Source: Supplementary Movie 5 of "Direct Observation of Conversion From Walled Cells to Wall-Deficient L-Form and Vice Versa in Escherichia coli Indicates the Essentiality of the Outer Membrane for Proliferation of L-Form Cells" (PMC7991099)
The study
The authors trap E. coli in a microfluidic device, block cell wall (peptidoglycan) synthesis with antibiotics in sucrose-containing hypertonic medium, usually under nitrogen (anaerobic), and film the cells to ask what wall-deficient cells need, including the role of the outer membrane.

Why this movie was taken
Mg2+ binds phosphate groups of lipopolysaccharide and contributes to outer membrane integrity. The movie compares wild-type cells (BW25113) in NB/MSM medium with penicillin G (PenG, added at time 0) at two Mg2+ levels. Left: high Mg2+ (about 20 mM). Right: low Mg2+ (none added; estimated about 70 µM from the broth). Both are under a 0.7 µm ceiling. Phase contrast, no fluorescent marker. The regularly spaced dark square-like structures are braces of the device, not cells. One image every 10 min; printed clock (h:min) 00:00 to 06:00. Scale bar 5 µm.

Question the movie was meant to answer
How do cell shape, size and survival change over time in PenG, and does this differ between high and low Mg2+?

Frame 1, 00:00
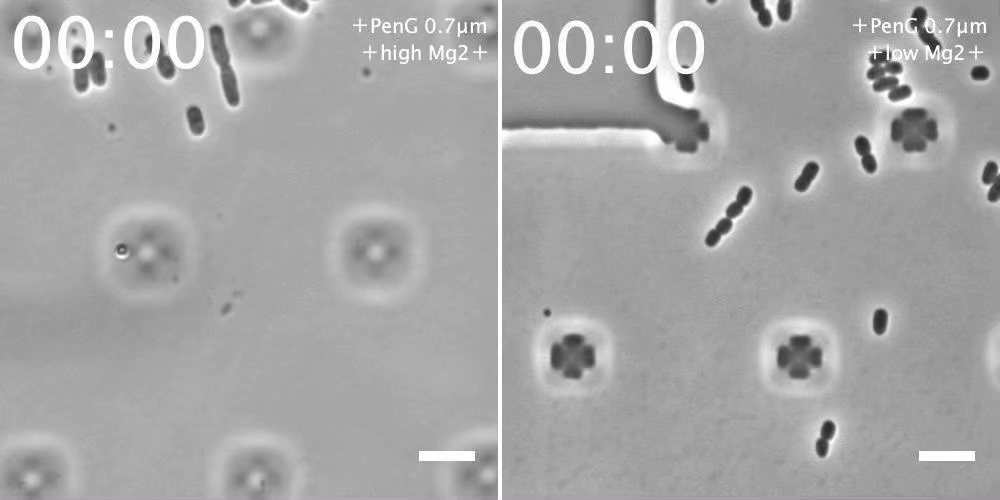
Each E. coli cell is still an intact walled rod, held in shape by a three-layer envelope: an inner membrane, a thin peptidoglycan mesh that bears turgor, and an outer membrane whose lipopolysaccharides (LPS) are bridged at their phosphates by Mg2+. Normally, synthases insert new peptidoglycan along the flanks for elongation and at midcell for division, in balance with hydrolases that open the mesh. PenG acylates the transpeptidases (penicillin-binding proteins) that cross-link it, so continued growth and hydrolysis should leave the wall weakened. The sucrose medium lowers the osmotic pressure difference that would otherwise burst such cells, which may leave the outer membrane as an important mechanical support. The two Mg2+ levels test whether stabilising it changes the cells' fate.

At time 0 PenG has not yet visibly acted: both populations show smooth, phase-dense rods about 2–4 µm long, without bulges or ghosts, so their cytoplasm is retained. Waisted pairs on both sides, and a chain of four at low Mg2+, indicate recent or ongoing division. The low-Mg2+ cells look shorter and stubbier, perhaps reflecting earlier growth or osmotic state; their darker appearance may partly be focus. This starting difference, and the few cells in view, must be remembered in later comparisons.

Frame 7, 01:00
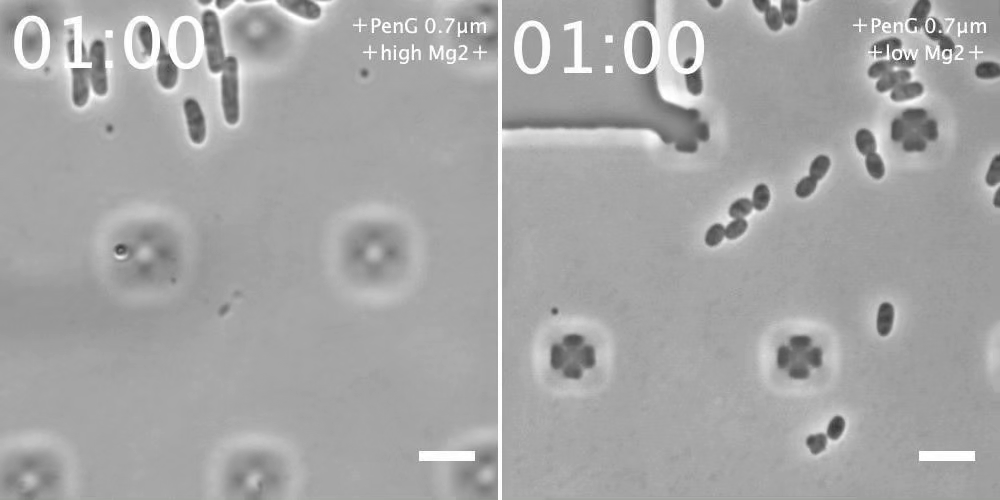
Over this first hour with PenG, cells at both Mg2+ levels keep growing, so the drug has not stopped biosynthesis, and most of the existing wall still bears load. At high Mg2+ growth is mainly lengthwise: the isolated rod goes from roughly 2.7 to 4 µm, and the end-to-end pair elongates until the partners slip past each other. Rod shape therefore persists, presumably through old peptidoglycan and residual synthesis.

At low Mg2+ the cells lengthen less and become wider and more ovoid. Their constrictions deepen, suggesting that septation already under way continued, and the growing chain of four buckles into a zigzag at its junctions. Between 00:50 and 01:00, one cell of the lowest pair abruptly becomes lobed, probably where its weakened wall gave way, yet it stays phase-dark and is not a ghost. Cells look paler and mottled, perhaps through cytoplasmic dilution, though focus could contribute. A weaker outer membrane could explain the earlier deformation, but these cells started stubbier and only one has failed visibly.

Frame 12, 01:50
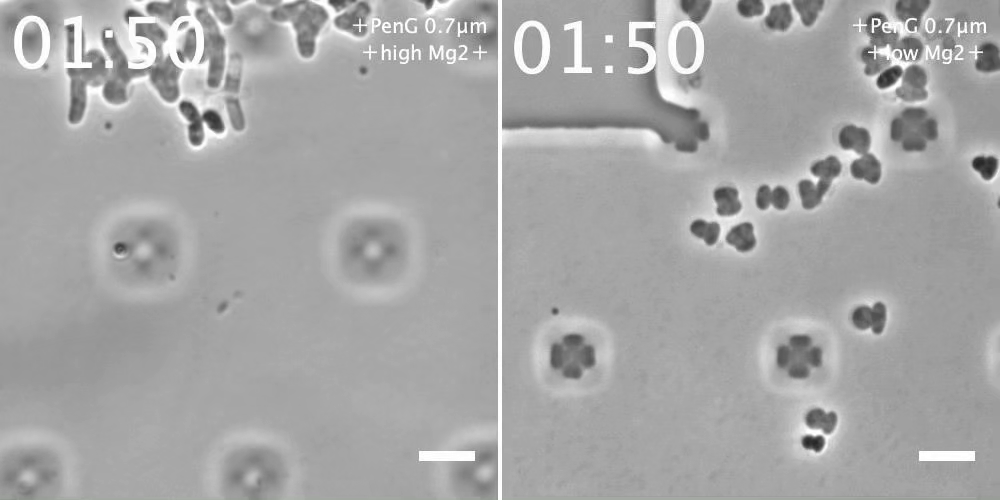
The walls now fail locally in both populations, and cytoplasm pushes out through the gaps while the rest of each rod keeps its shape. At low Mg2+, the end cell of the chain buds from its flank by 01:10 and the lone rod near midcell by 01:20. The buds round up and enlarge over the following frames, and by 01:50 nearly every cell is lobed. Turgor and continued growth probably drive this extrusion where hydrolases open uncross-linked peptidoglycan; active division sites may explain the midcell bias.

At high Mg2+, bulging begins around 01:20–01:30, producing broad, branched cells, so low Mg2+ led by roughly 20 minutes.

Some cells die on both sides. The cell beside the device wall at low Mg2+ pales by 01:10, and a long rod at high Mg2+ pales by 01:40 yet stays rod-shaped, suggesting that it lost cytoplasm while most of its wall remained. Others become compact and darker, including the budded high-Mg2+ rod, probably by losing water; their viability is unclear. High Mg2+ therefore does not prevent early lysis.

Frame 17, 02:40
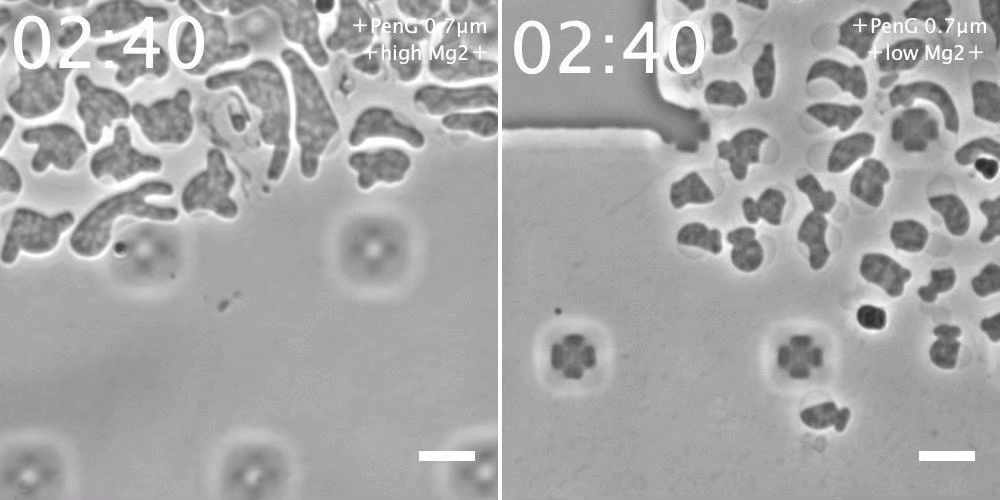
The wall-compromised cells now separate into layers, most clearly at low Mg2+. There, pale, thinly bounded bubbles, only a faint rim on single cells at 01:50, become plain beside the dark cytoplasm by 02:00–02:20, and by 02:40 many cells have one, often with the cytoplasm indented into a crescent. These are probably swollen periplasm: the outer membrane lifts off where peptidoglycan no longer tethers it, and scarce Mg2+ may leave LPS packing looser and easier to stretch. Slower inner-membrane growth could do the same: in spheroplasts of a related enterobacterium, a large periplasm forms because the outer membrane expands faster than the plasma membrane [PMC7264237]. High-Mg2+ cells form smaller bubbles too, so Mg2+ appears to limit this separation, not abolish it.

At high Mg2+, growing cytoplasm fills broad, flattened bodies up to about 9 µm long that retain rod-width arms, likely remnants of old wall. Low-Mg2+ cells mostly remain 3–5 µm across. More cells enter view on both sides, probably pushed by crowding, so this is not proof of division.

Compact dark cells have mixed fates: the high-Mg2+ budded one re-expands by 02:00, so darkening can be reversible, whereas the lowest low-Mg2+ one is a ghost by 02:20. Another low-Mg2+ cell condenses at 02:10 and stays dark.

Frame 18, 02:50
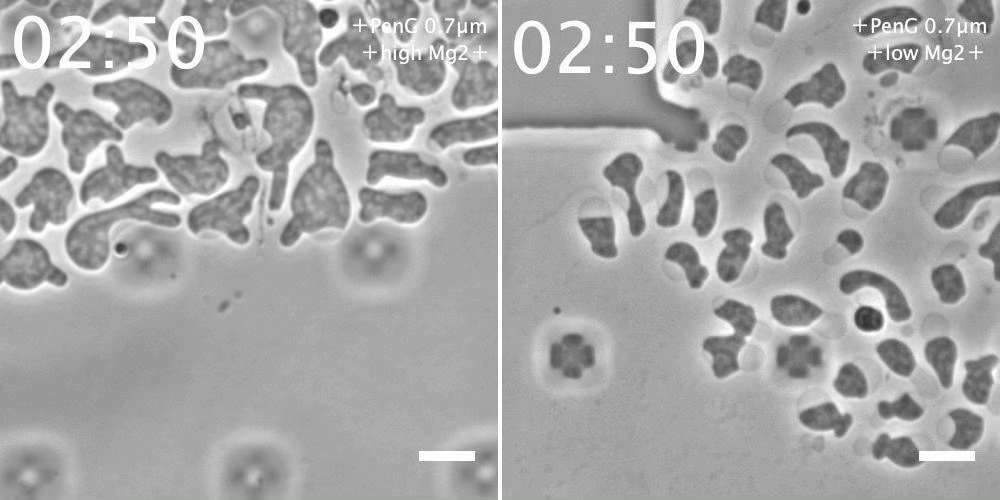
At low Mg2+, separation of the envelope continues. Most cells now carry a single rounded bubble that meets the cytoplasm at sharp corners and presses it into a concave face, so the outer membrane has probably peeled off one patch and stayed attached elsewhere. The crescent cell with a side bump keeps its large bubble while its cytoplasm becomes a thinner arc. The inner membrane remains closed, since the cytoplasm stays dark and sharply bounded. The fluid may come from periplasmic solutes drawing in water, or from the cytoplasm as in plasmolysis; phase contrast cannot tell.

High-Mg2+ cells instead mostly fill their envelopes. The curved cell's free end swells into a round body while its narrow arms persist, supporting old wall as a local restraint. A few of these cells have only small clear pockets.

Both groups advance into open space, the low-Mg2+ cells faster and more loosely, so their higher count is not proof of division. Granular debris now surrounds one low-Mg2+ brace, suggesting further lysis.

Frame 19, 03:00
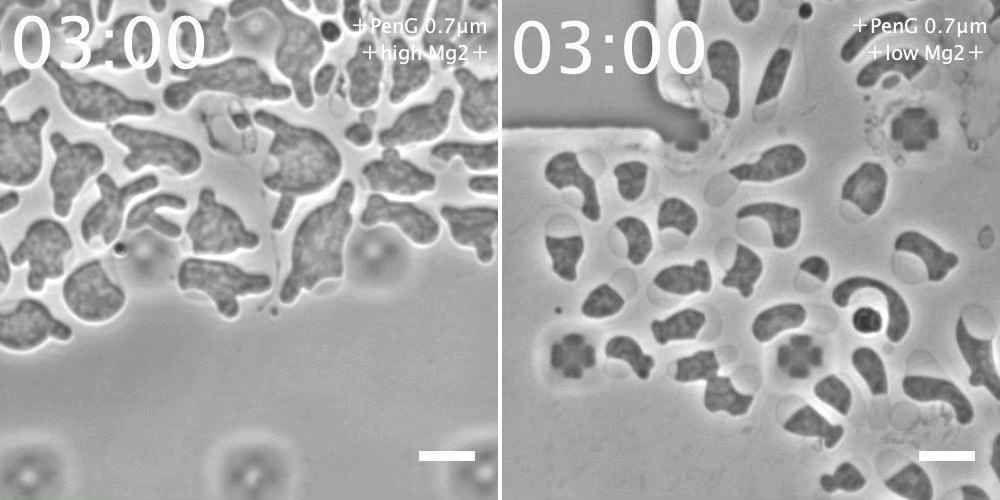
At high Mg2+, a wall-compromised cell divides. The curved cell beside the device brace had its swollen end joined to the forked arms by a neck of cytoplasm at 02:50. By 03:00 that neck is gone, leaving a rounded body about 5 µm across and a smaller forked piece. Both stay phase-dark, so the inner membrane apparently resealed on each side without major leakage. Inheritance looks unequal: the fork keeps the rod-width arms and probably most of the old wall, while the armless body rounds up except for one flat face, where a clear bubble under lifted outer membrane points back toward the brace. Growth plus pulling or squeezing by neighbours and the brace could have thinned the neck until it broke; residual FtsZ-driven constriction is also possible, and ten-minute sampling misses the scission itself.

Neighbouring high-Mg2+ cells keep broadening, with only small clear pockets. At low Mg2+, nearly every cell still carries a large bubble against a concave or flat cytoplasmic face. These cells spread further yet stay dark, so the separated envelope is not immediately lethal, although fresh-looking debris among the lower cells suggests continued lysis.

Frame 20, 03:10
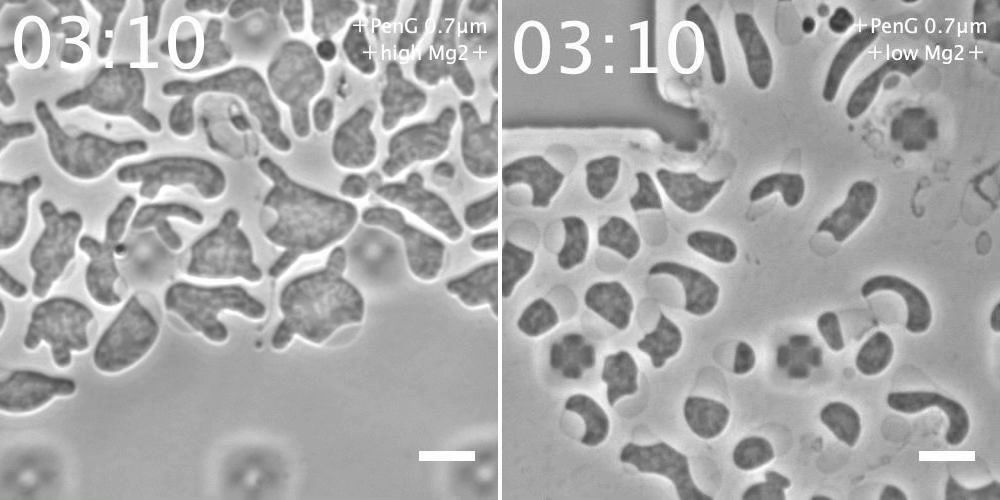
At low Mg2+, the pale bubbles prove to be part of the cells rather than free vesicles. The crescent cell, its spiked neighbour and the small half-moon cell shift together by nearly 10 µm, each keeping its bubble on the same face. Such group movement points to passive transport, by growth pressure or fluid flow, not motility, and the separated outer membrane survives it. Most cytoplasm stays dark and sharply bounded, so the inner membrane still holds. Elongated cells now pass the device corner in similar alignment, probably shaped by confinement or shear. One oval cell shows no clear bubble, but its history is uncertain.

At high Mg2+, the armless product of the 03:00 division stays phase-dark but changes from round to a longer, flat-sided body as the colony advances, its clear bubble still on the end facing the brace. It therefore survives scission so far and deforms readily, as expected with little restraining wall. Beside it, the tall cell between the braces spreads into a broad body, keeping short arms and a small clear pocket: growing cytoplasm still largely fills its envelope.

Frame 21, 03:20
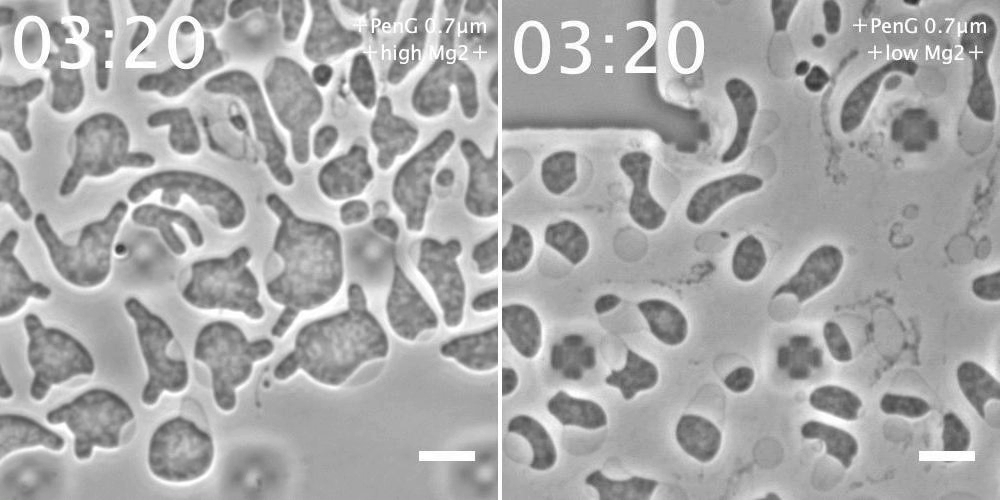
At high Mg2+, another wall-compromised cell is being drawn out and may be dividing. At 03:10 it was one continuous dark body bent around a brace. The advancing colony has now carried most of its cytoplasm past the brace as a teardrop, leaving a cap about 2 µm long behind, with only a thin, pale neck between them. Being caught on the brace while growth pressure pushed the rest forward probably stretched the neck, which favours mechanical pulling over an FtsZ ring here. The neck may hold little cytoplasm or be mainly an envelope tether, so scission is not yet proven. The probable armless product from 03:00 has rounded again and still carries its clear bubble, so high-Mg2+ envelopes can also separate.

At low Mg2+, a cell probably divides its cytoplasm inside its own envelope. The crescent that moved by 03:10 ended in a thin horn curving over its bubble; now a small dark oval sits where the horn tip was, the main body has rounded, and one bubble spans the gap between them. Stretching of so thin a horn could have pinched it off. One cell near the device corner is dumbbell-shaped, but nothing shows it dividing. Pale, cytoplasm-free vesicles and strings of debris are more evident, consistent with continued lysis or envelope shedding, although flow may have brought some in.

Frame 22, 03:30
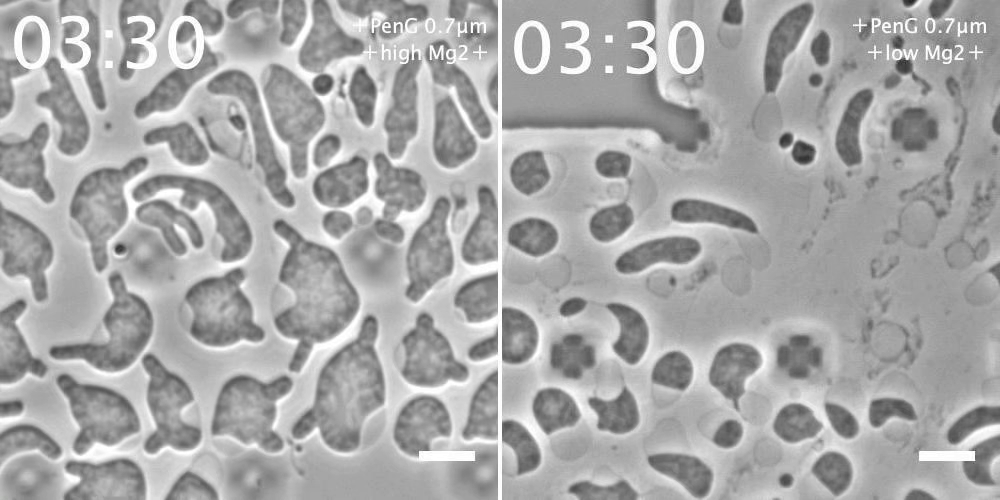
At low Mg2+, a wall-compromised cell appears to divide its cytoplasm without dividing its outer membrane. The dumbbell-shaped cell near the device corner, which the last note could not call dividing, is replaced by two dark bodies of roughly 3–4 µm. A single pale bubble still spans their sides, so the inner membrane probably pinched and resealed inside a shared envelope. In walled E. coli, Tol-Pal links the invaginating outer membrane to septal peptidoglycan; lost wall could uncouple the two. The central waist and lack of an obvious snag leave FtsZ constriction possible, but tension or membrane instability could also split it. Beside the brace, the small oval and larger cell from the probable 03:20 split still flank one bubble, the larger again a crescent, so such a state can last.

At high Mg2+, the thin neck at the brace is gone and a small dark cap remains, supporting scission by stretching. A rounded cell ahead may be the teardrop, though its identity is uncertain. Neighbours broaden as the colony advances, still filling most of their envelopes.

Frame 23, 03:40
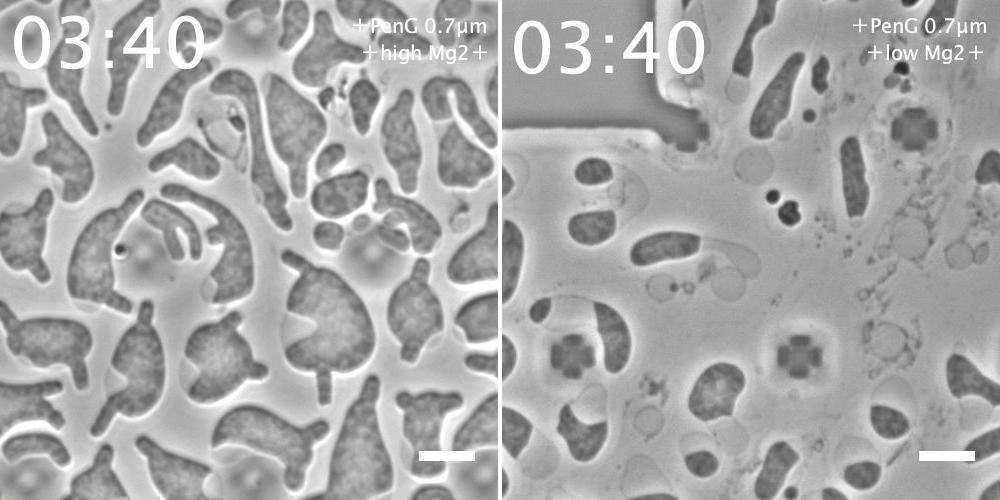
At high Mg2+, growth continues in the wall-compromised cells while fluid-filled pockets open more clearly within their envelopes. The large two-armed cell below the brace broadens to roughly 8 µm as its shallow notch sharpens into a pale wedge. A thin outer boundary still spans the mouth, so the outer membrane has probably stayed bowed outward while the inner membrane retreats. Smaller notches mark several neighbours: high Mg2+ limits separation rather than preventing it. Rod-width arms persist, whereas cell bodies bend around braces, again suggesting that stiff old wall survives mainly in the arms.

At low Mg2+, the two bodies near the device corner remain separate beside one shared bubble, strengthening the case for cytoplasmic division inside a common outer membrane. The small oval and crescent move farther apart around their brace, yet an envelope still bridges them, apparently stretching without tearing. Fewer cells remain in the field, but few new ghosts replace them, so transport probably explains much of the loss; death cannot be counted from this.

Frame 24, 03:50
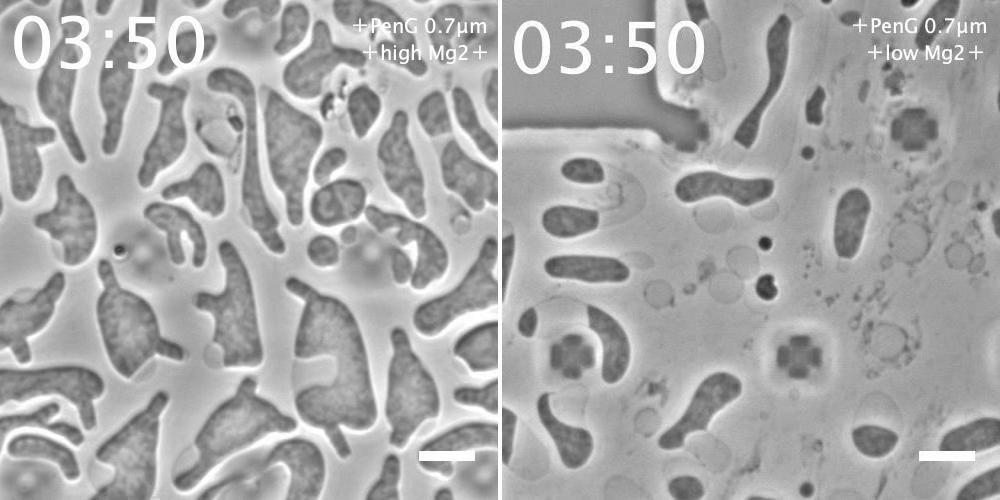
At high Mg2+, the inner membrane retreats further from the outer membrane in the large two-armed cell. Its wedge becomes a deep, square-ended pocket reaching roughly halfway across the body, while a thin envelope still spans the mouth. The cytoplasm thus bends into a C, but stays continuous and has not divided. The body also lengthens to about 13 µm and narrows slightly, so growth and stretching by the advancing colony may both contribute.

The two cells curved around the nearby brace slip past it: one rounds out between its arms, the other straightens. Their bodies therefore deform with the obstacle, while the short arms keep rod width, supporting local remnants of old wall. At the other brace, the cap left by the earlier scission now lies in the hollow of a hooked cell, still dark. A rounded cell beside it shows pale compartments inside its dark cytoplasm, possibly internal vacuoles, although locally thin cytoplasm could look similar.

At low Mg2+, the paired bodies near the device corner still flank one bubble, and an envelope still bridges the oval and crescent, so separated cytoplasm persists inside a shared outer membrane. The formerly rounded cell below, if correctly matched, is now a dumbbell; it has not split.

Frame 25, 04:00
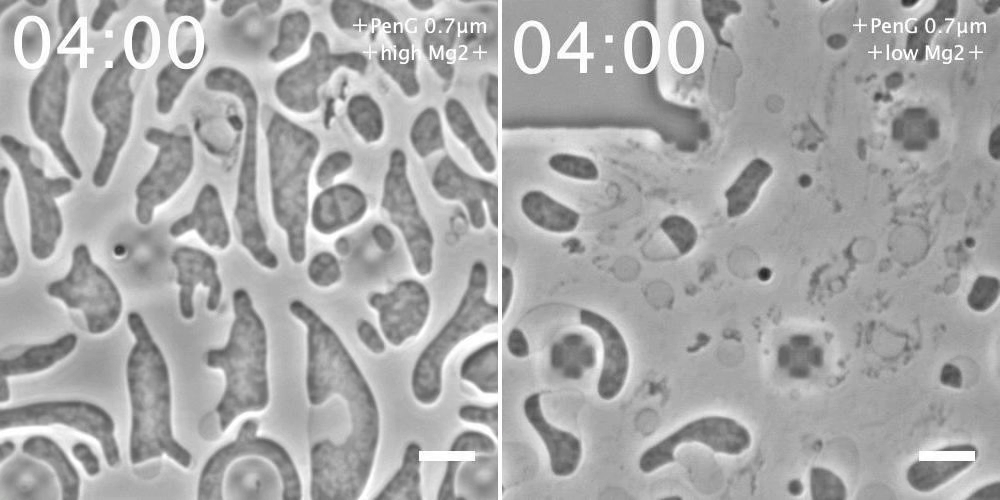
At high Mg2+, a wall-compromised cell appears to lose a piece as the colony drags it past a brace. At 03:50 it was a hooked body with an arm, cradling a small separate lobe, probably the cap left there earlier. Now a rounded body about 5 µm across, with a knob, lies beyond the brace beside a separate 3 µm rodlet, and a small oval remains at the brace. Two bodies have become three, so one new scission is likely: either the oval is the left-behind arm and the rodlet the old cap, or the reverse. All stay phase-dark, so membranes probably resealed. As at 03:20–03:30, snagging plus growth pressure favours mechanical scission over an FtsZ ring.

The large two-armed cell is carried onward, its pocket rounding and enlarging, yet about 2.5 µm of cytoplasm still joins its halves. Another cell now arches around a lower brace.

At low Mg2+, the lower dumbbell bends around its bubble instead of splitting, so a waist does not guarantee division. The oval and crescent remain bridged, and a faint, stretched envelope still encloses the fluid between the corner pair, so divided cytoplasm has now shared one outer membrane for half an hour. One of two compact dark bodies is gone, with dark fragments nearby, probably lysed.

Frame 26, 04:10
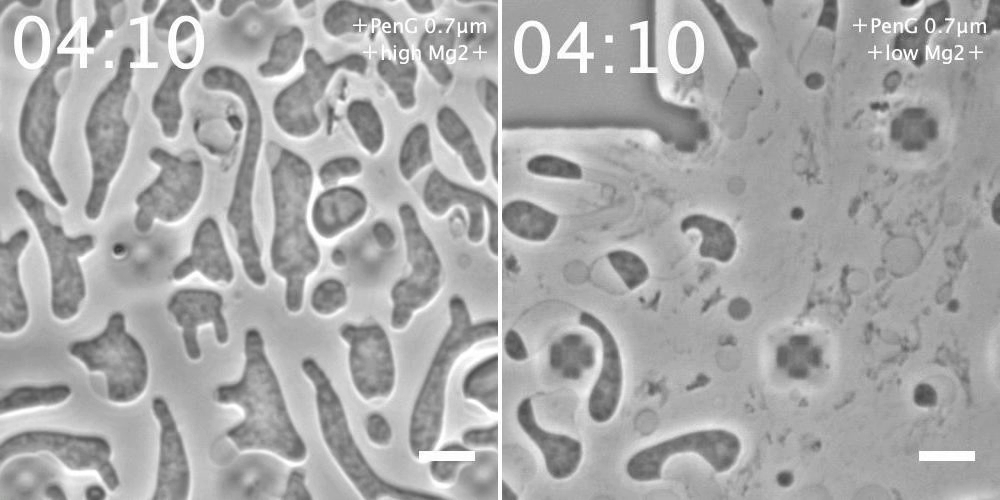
At high Mg2+, the cytoplasm, now largely unrestrained by wall, flows into new shapes as the colony advances, while the arms behave as stiff inserts. The large two-armed cell, if correctly matched, is drawn into a strip about 3 µm wide, its pocket closed or carried out of view. The next cell flattens and flares at its leading end near a brace. Small arms, such as the two legs of the comb-shaped cell, rotate with their bodies but keep rod width, as expected for remnants of old wall. The rodlet seen at 04:00 now lies well ahead of the rounded body, with both phase-dark, confirming that they are separate.

At low Mg2+, a blocky rod near the device corner probably becomes the hooked cell, though no bubble boundary is clear in its bay. The arched cell curves further, the oval and crescent remain bridged by envelope, and the corner pair still shares one. The last compact dark body changes abruptly: it swells from about 1.1 to 2.0 µm across and pales to a smooth grey disc, so its membrane has probably become leaky and much of its cytoplasm has escaped. Death therefore continues here, while other cells simply move out of view.

